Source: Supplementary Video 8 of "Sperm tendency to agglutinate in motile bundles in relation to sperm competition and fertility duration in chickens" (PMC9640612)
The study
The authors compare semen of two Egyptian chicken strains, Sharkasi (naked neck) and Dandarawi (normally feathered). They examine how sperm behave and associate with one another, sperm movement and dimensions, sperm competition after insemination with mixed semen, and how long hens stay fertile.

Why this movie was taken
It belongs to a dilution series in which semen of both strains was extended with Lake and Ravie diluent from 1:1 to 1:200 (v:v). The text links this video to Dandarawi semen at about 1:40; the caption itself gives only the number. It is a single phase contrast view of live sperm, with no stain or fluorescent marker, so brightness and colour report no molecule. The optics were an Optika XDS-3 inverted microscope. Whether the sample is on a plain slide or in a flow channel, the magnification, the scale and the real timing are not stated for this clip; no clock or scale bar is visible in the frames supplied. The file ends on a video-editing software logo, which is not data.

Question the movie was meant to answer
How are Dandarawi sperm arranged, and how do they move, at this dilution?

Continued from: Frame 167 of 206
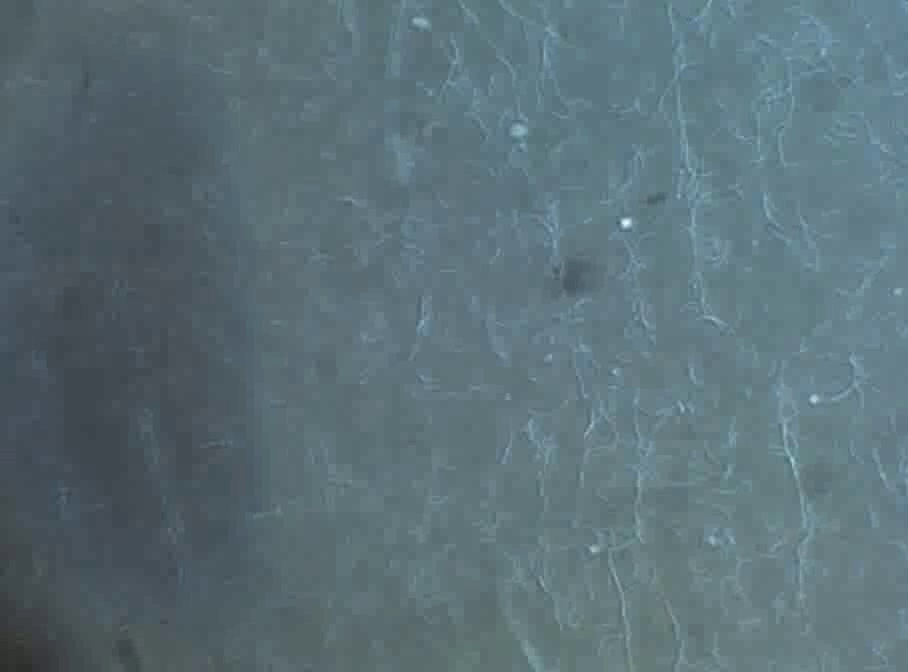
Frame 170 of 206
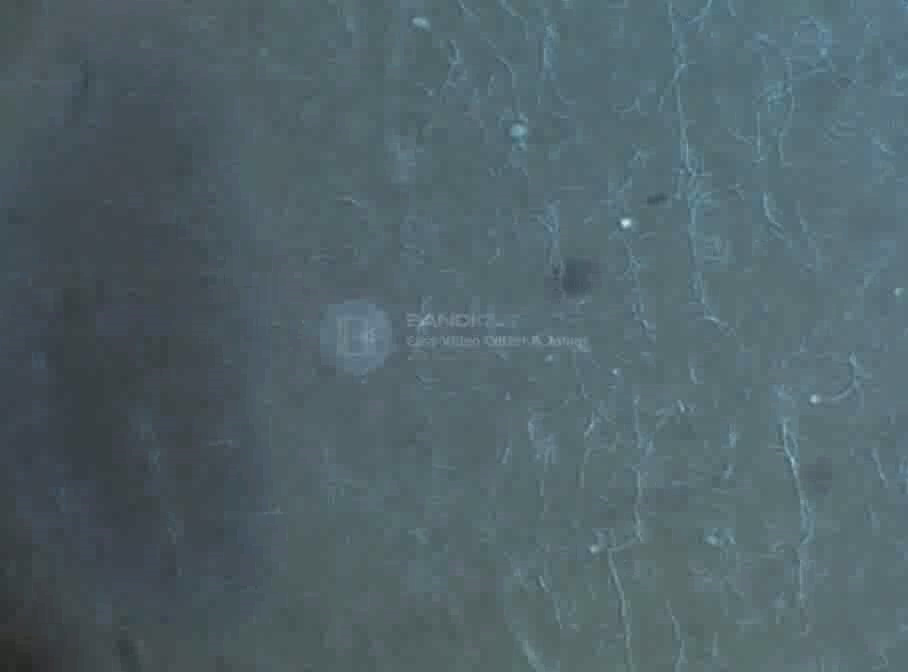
The Dandarawi sperm show no biological change here, because the recording has in effect ended: every cord, junction and round body keeps its exact place while the editing-software logo fades in over a darkening still picture. Even the bodies that had been drifting along the strand axis, and the single threads that had flexed at every frame, are motionless together, as only a frozen picture would show.

The fainter threads, including those in the shaded area, lose contrast through the fade and compression, so they do not show sperm dispersing, leaving or dying. The stillness likewise says nothing about motility.

The evidence therefore stops with the earlier live frames: bundled and separate sperm coexist at this dilution, with threads that bend in place and contacts that probably form and release under weak drift. Whether adhesion, mucus or entanglement holds them, and how fast any cell swims, remains unresolved.

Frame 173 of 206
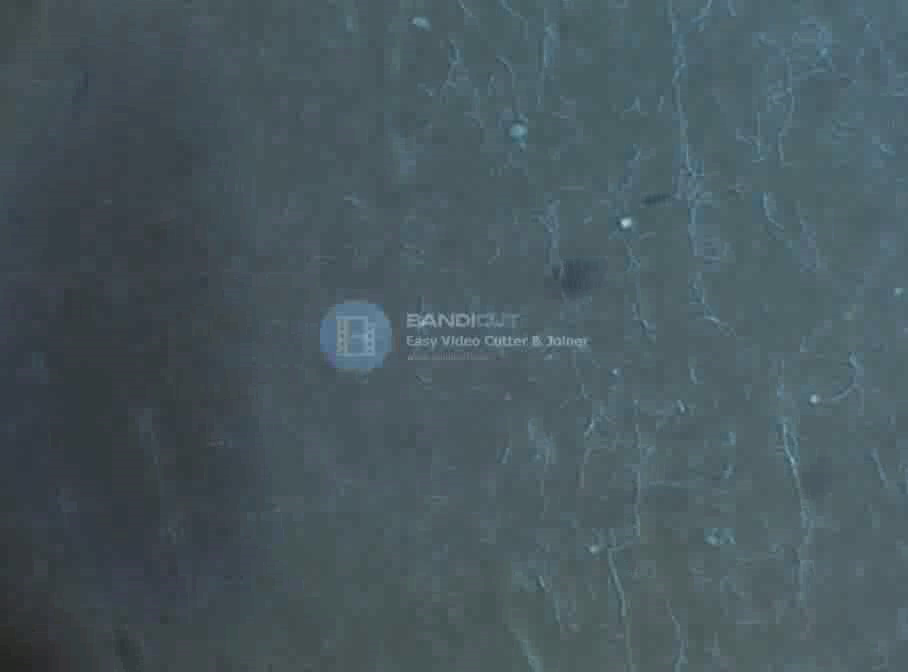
The Dandarawi sperm again show no biological change, because the still picture simply goes on darkening beneath the editing-software logo. Every cord, the bent strand ending at the small round body, and the round bodies that had earlier drifted all keep their exact places, as a frozen image would show and a live, drifting sample would not.

Threads in the shaded area and along the finer branches fade or break into blocks as contrast falls, so their apparent thinning is not separation, loss or death of sperm. This stillness also cannot be counted as evidence that the bundles are stable or anchored, or that the flagella have stopped. The conclusions from the live frames are neither strengthened nor weakened.

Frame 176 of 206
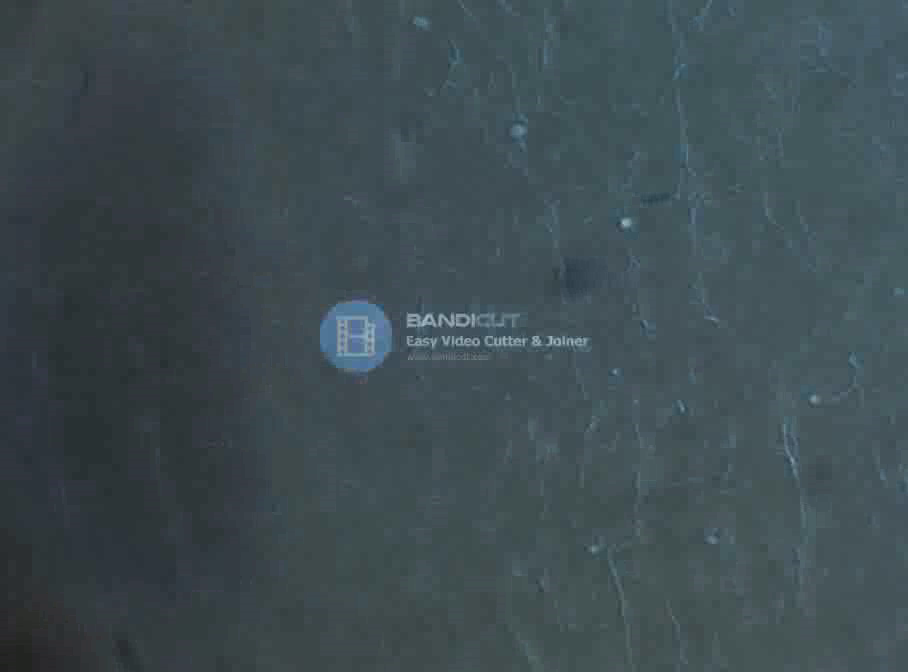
The Dandarawi sperm show no biological change here: the same still picture goes on darkening beneath the logo, and every cord, junction and round body that remains visible keeps its exact place.

Because nothing is moving, the fade works as an accidental control for poor picture quality. The thick cords and bright round bodies survive, while single curved threads, the fine side branches of the long cord beyond the brightest body and the tangled tuft on the outer, well-lit side blur or vanish. A cord can thus seem to lose its branches, or a tuft to dissolve, without any sperm letting go. The caution applies mainly to the opening frames, up to frame 19, which were blurred by compression and probably overstated how bundled the sample is. From frame 21 to frame 155 fine detail stayed nearly constant, so the bending, joining and parting of clear threads there is better evidence.

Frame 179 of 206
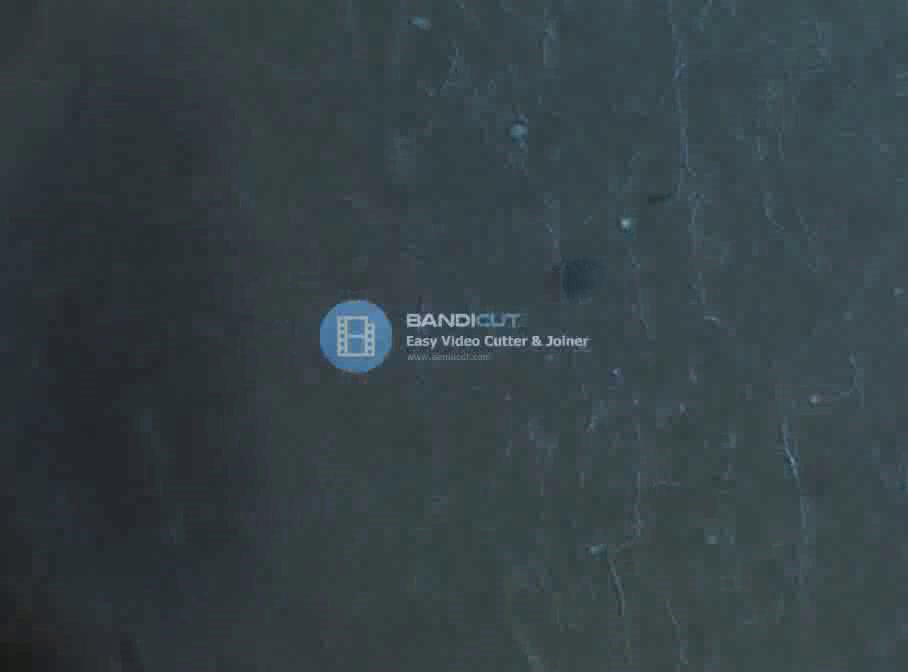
The Dandarawi sperm show no biological change: the still picture goes on darkening beneath the logo, and the cords, junctions and round bodies that can still be seen keep their exact places.

The fade now reaches structures I had treated as robust. The strand downstream of the brightest body loses its frayed end, and the large cord beside that body thins at its lower tip. The round body between the lower branched cord and the outer cord is nearly gone, although nothing has moved. A dim round body can vanish just as a thread can, so where the picture is poor only changes in position or bending of clearly visible structures are safe evidence. This concerns the fade and the blurred opening frames more than the clear live stretch between them. Swimming speed, and what holds the bundles together, remain unresolved.

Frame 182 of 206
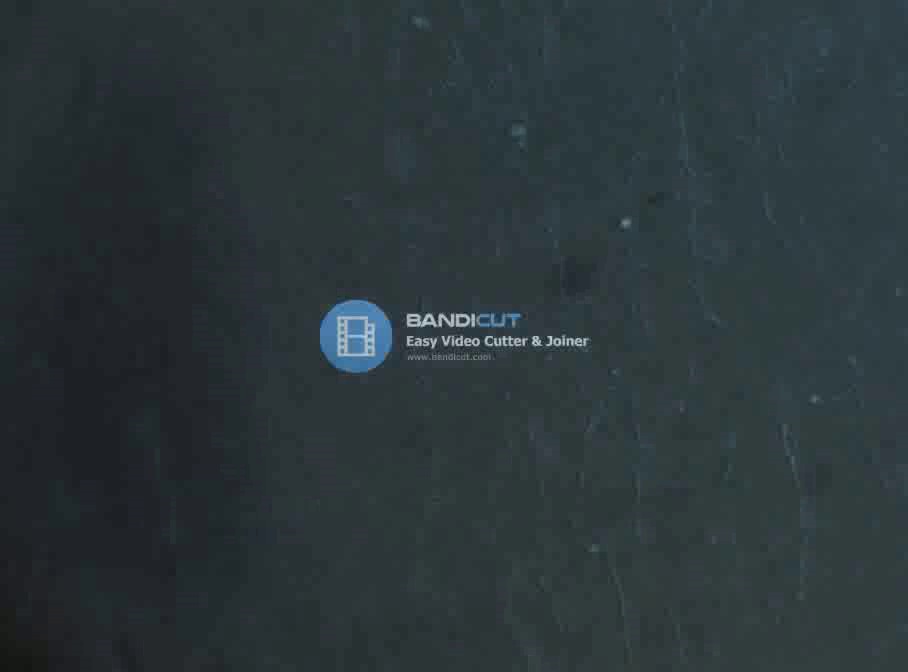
The Dandarawi sperm show no biological change, because the same still picture keeps darkening beneath the logo. The brightest round body, the large body upstream of it and the main cords that remain visible all keep their exact places.

The fade now imitates two events that matter for reading sperm contacts. The lower cord seems to detach from its small round body as the curved link between them disappears, and the bent strand ending at another small body almost loses its connection, yet neither strand nor body moves. In the shaded area, a faint thread blurs and then sharpens again, so compression can create apparent gains as well as losses. Joining or release is therefore most convincing where a clearly visible strand also moves or bends, as many did in the live frames. This leaves the coexistence of bundled and separate sperm intact.

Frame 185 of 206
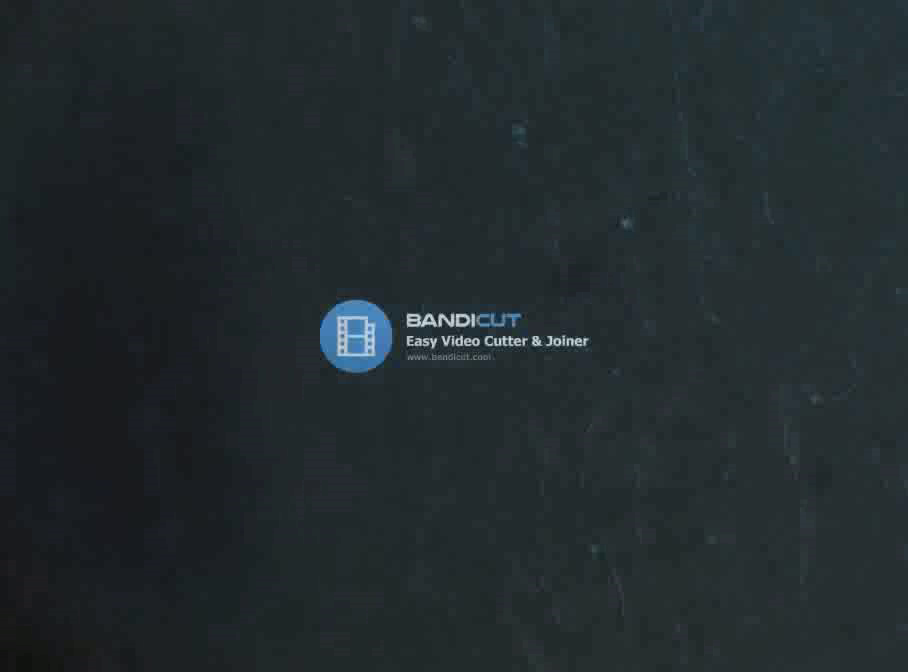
The Dandarawi sperm show no biological change: the same still picture keeps darkening beneath the logo, and the brightest round body, the large body upstream of it and the remaining pieces of cord all keep their exact places.

The long cord beyond the brightest body loses most of its lower half, and the branched cord on the well-lit side breaks into faint segments, as if sperm were separating along its length. Meanwhile the bent strand ending at its small round body, which had almost lost its connection at frame 182, looks joined again. Nothing moved in either case, so fading and compression can mimic both fragmentation and re-attachment. This is a caution for the blurred opening frames and for faint threads, and says nothing new about motility or what holds the bundles together.

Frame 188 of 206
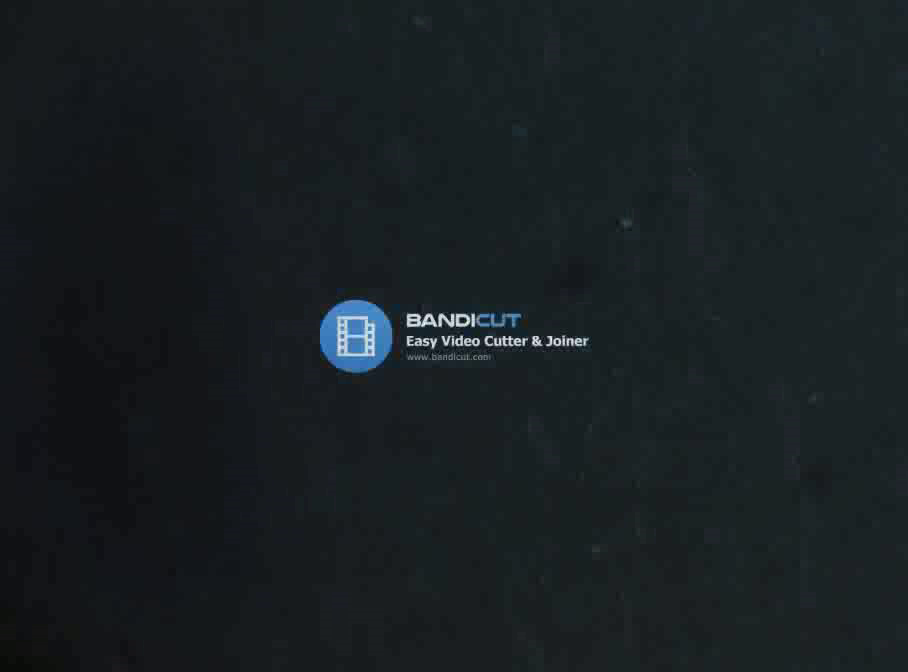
The Dandarawi sperm show no biological change: the still picture goes on darkening beneath the logo, and the brightest round body and the out-of-focus specks, still visible, keep their exact places.

Almost all of the sperm cords have now dropped below detection. The bent strand loses its curved link to its small round body first, and the lower cord beside another body follows, with no movement in either. The large body upstream of the brightest one nearly vanishes too, although the smaller, brighter body remains, so contrast rather than size decides what survives the fade. This field now looks nearly empty of sperm, yet it is the same image in which bundled and separate threads were plain. Nothing here bears on motility or on what holds the bundles together, and those questions rest on the live frames alone.

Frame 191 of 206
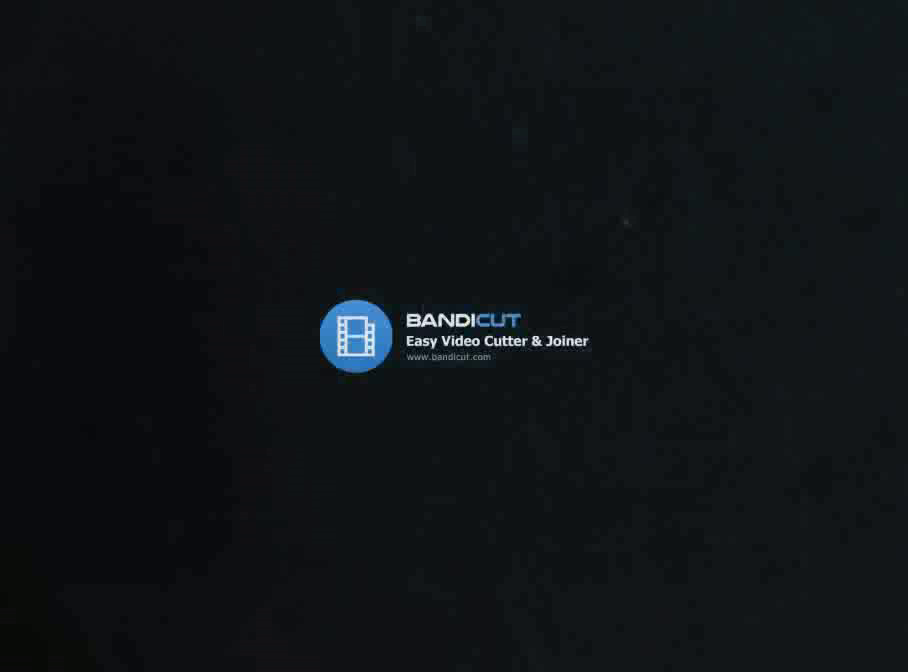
The Dandarawi sperm show no biological change: the still picture has darkened almost to black beneath the logo, and the last traces of their cords on the well-lit side drop below detection. The two small round bodies that had marked the ends of cords disappear as well, without having moved.

The brightest round body keeps its place but dwindles to a point, while the large body upstream of it is left as a blocky patch that seems to lengthen. Neither is a cell shrinking or changing shape, so apparent size is no safer than presence or absence when contrast is this poor.

No sperm can be recognised now, so nothing further can be learned about their arrangement or motility. The live frames still support bundled and separate sperm coexisting and flexing under probable weak drift, with swimming speed and the nature of the contacts unresolved.

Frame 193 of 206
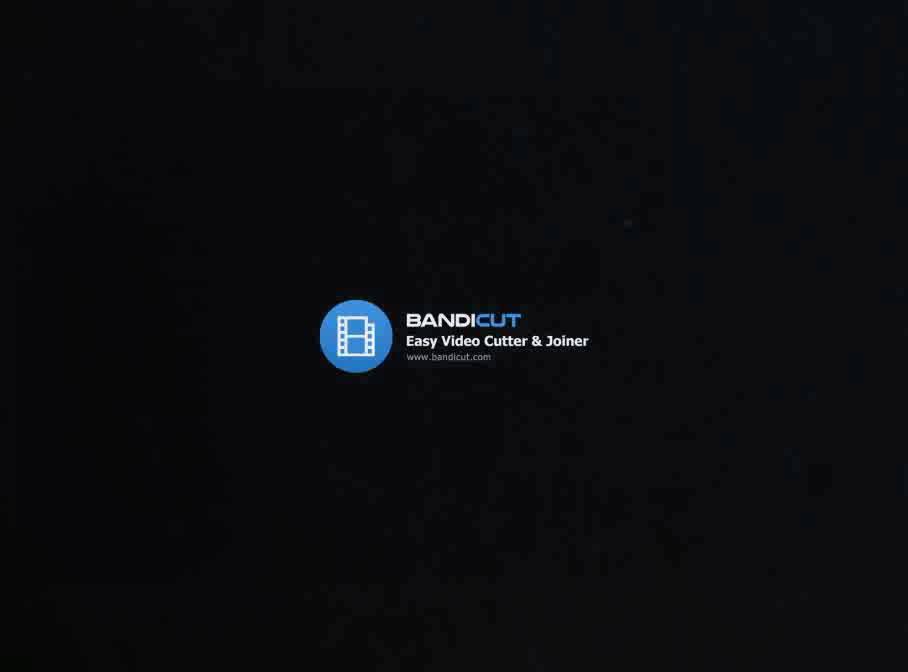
The Dandarawi sperm show no biological change, because the still picture has now faded almost completely to black beneath the logo and no head, flagellum or bundle can be recognised. The brightest round body is the last trace of the sample, a faint smudge in the same place, while the blocky remnant of the large body upstream of it falls to the limit of detection without moving.

This adds nothing about sperm arrangement, motility or survival. What is known still comes from the live frames: bundled and separate sperm coexist at this dilution, bending in place under probable weak drift, with swimming speed and the nature of the contacts unresolved.

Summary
Rooster sperm are long threads, moved, as known from other work, by dynein-driven flagellar bending. Here they form loose side-by-side bundles that splay and branch, amid many curved single threads that are probably individual sperm. Both states are present at frame 1 and clear from frame 20 to frame 155; compression hid many single threads before that. Throughout the clear stretch, threads and bundle branches bend at every frame and lose their detailed shape within two or three frames, while round bodies keep theirs. This is probably active flagellar bending. Over longer spans cords pivot, break, and re-form along one main axis, though many branch points last. Several round bodies creep the same way along that axis, most evenly by frame 93, so weak drift is probable; others stay fixed. Most threads do not travel with the drifting bodies, so many are probably pinned or swimming against the drift. Weak adhesion, mucus or entanglement could hold the contacts. The picture is frozen from frame 156, and frames from 167 only fade. Times are frame numbers because real timing is unknown.

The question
The movie answers the arrangement part fairly clearly, and the movement part in part. At this dilution, Dandarawi sperm are neither one dense mass nor fully dispersed: branched bundles sharing an axis coexist with separate curved threads (frames 20, 69, 137). The sperm look motile, because threads flex from frame to frame; in Supplementary Video 9, seen with the same optics, threads hardly change over five frames, so this flexing is not a recording effect. The bundles rearrange, shown best where clear cords bend, swing or hook (frames 36–50 and 117–135). Collective displacement of the round bodies fits weak drift (frames 69–117). Individual beat cycles and steady progress of a single cell cannot be followed, so speed, the share of motile cells and active group swimming remain undetermined. One clip cannot reveal what dilution or strain changed.

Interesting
1. Bundles share an axis, while many single threads point in other directions (frames 69, 137), and most threads stay behind as bodies drift past. Drift may straighten pinned bundles, or sperm may swim against it: Sharkasi bundles turn upstream and stick to walls and debris in a microchannel (PMC9338266). Moderately sure of the pattern, unsure of the cause. Test: measure orientation in a sealed, flow-free chamber and under controlled flow, with live and immobilised sperm.

2. Some cords keep one end at or beside a fixed round body and rearrange beyond it (frames 135–155; the bent strand at frame 137), and an oblique bundle briefly bridges to a tuft beside such a body (frames 46–48). These bodies could be anchors that seed bundles, or chance neighbours. Low to moderate confidence. Test: stain DNA and mucus, compare non-stick glass, and filter out the bodies.

3. The brightest round body sways, and backs up against the drift (about frames 52–60 and again at 90–93). Beating sperm may push it, or a stuck thread may pull it. The motion is fairly sure, the cause is not. Test: high-speed imaging with inert beads, before and after reversible motility inhibition.

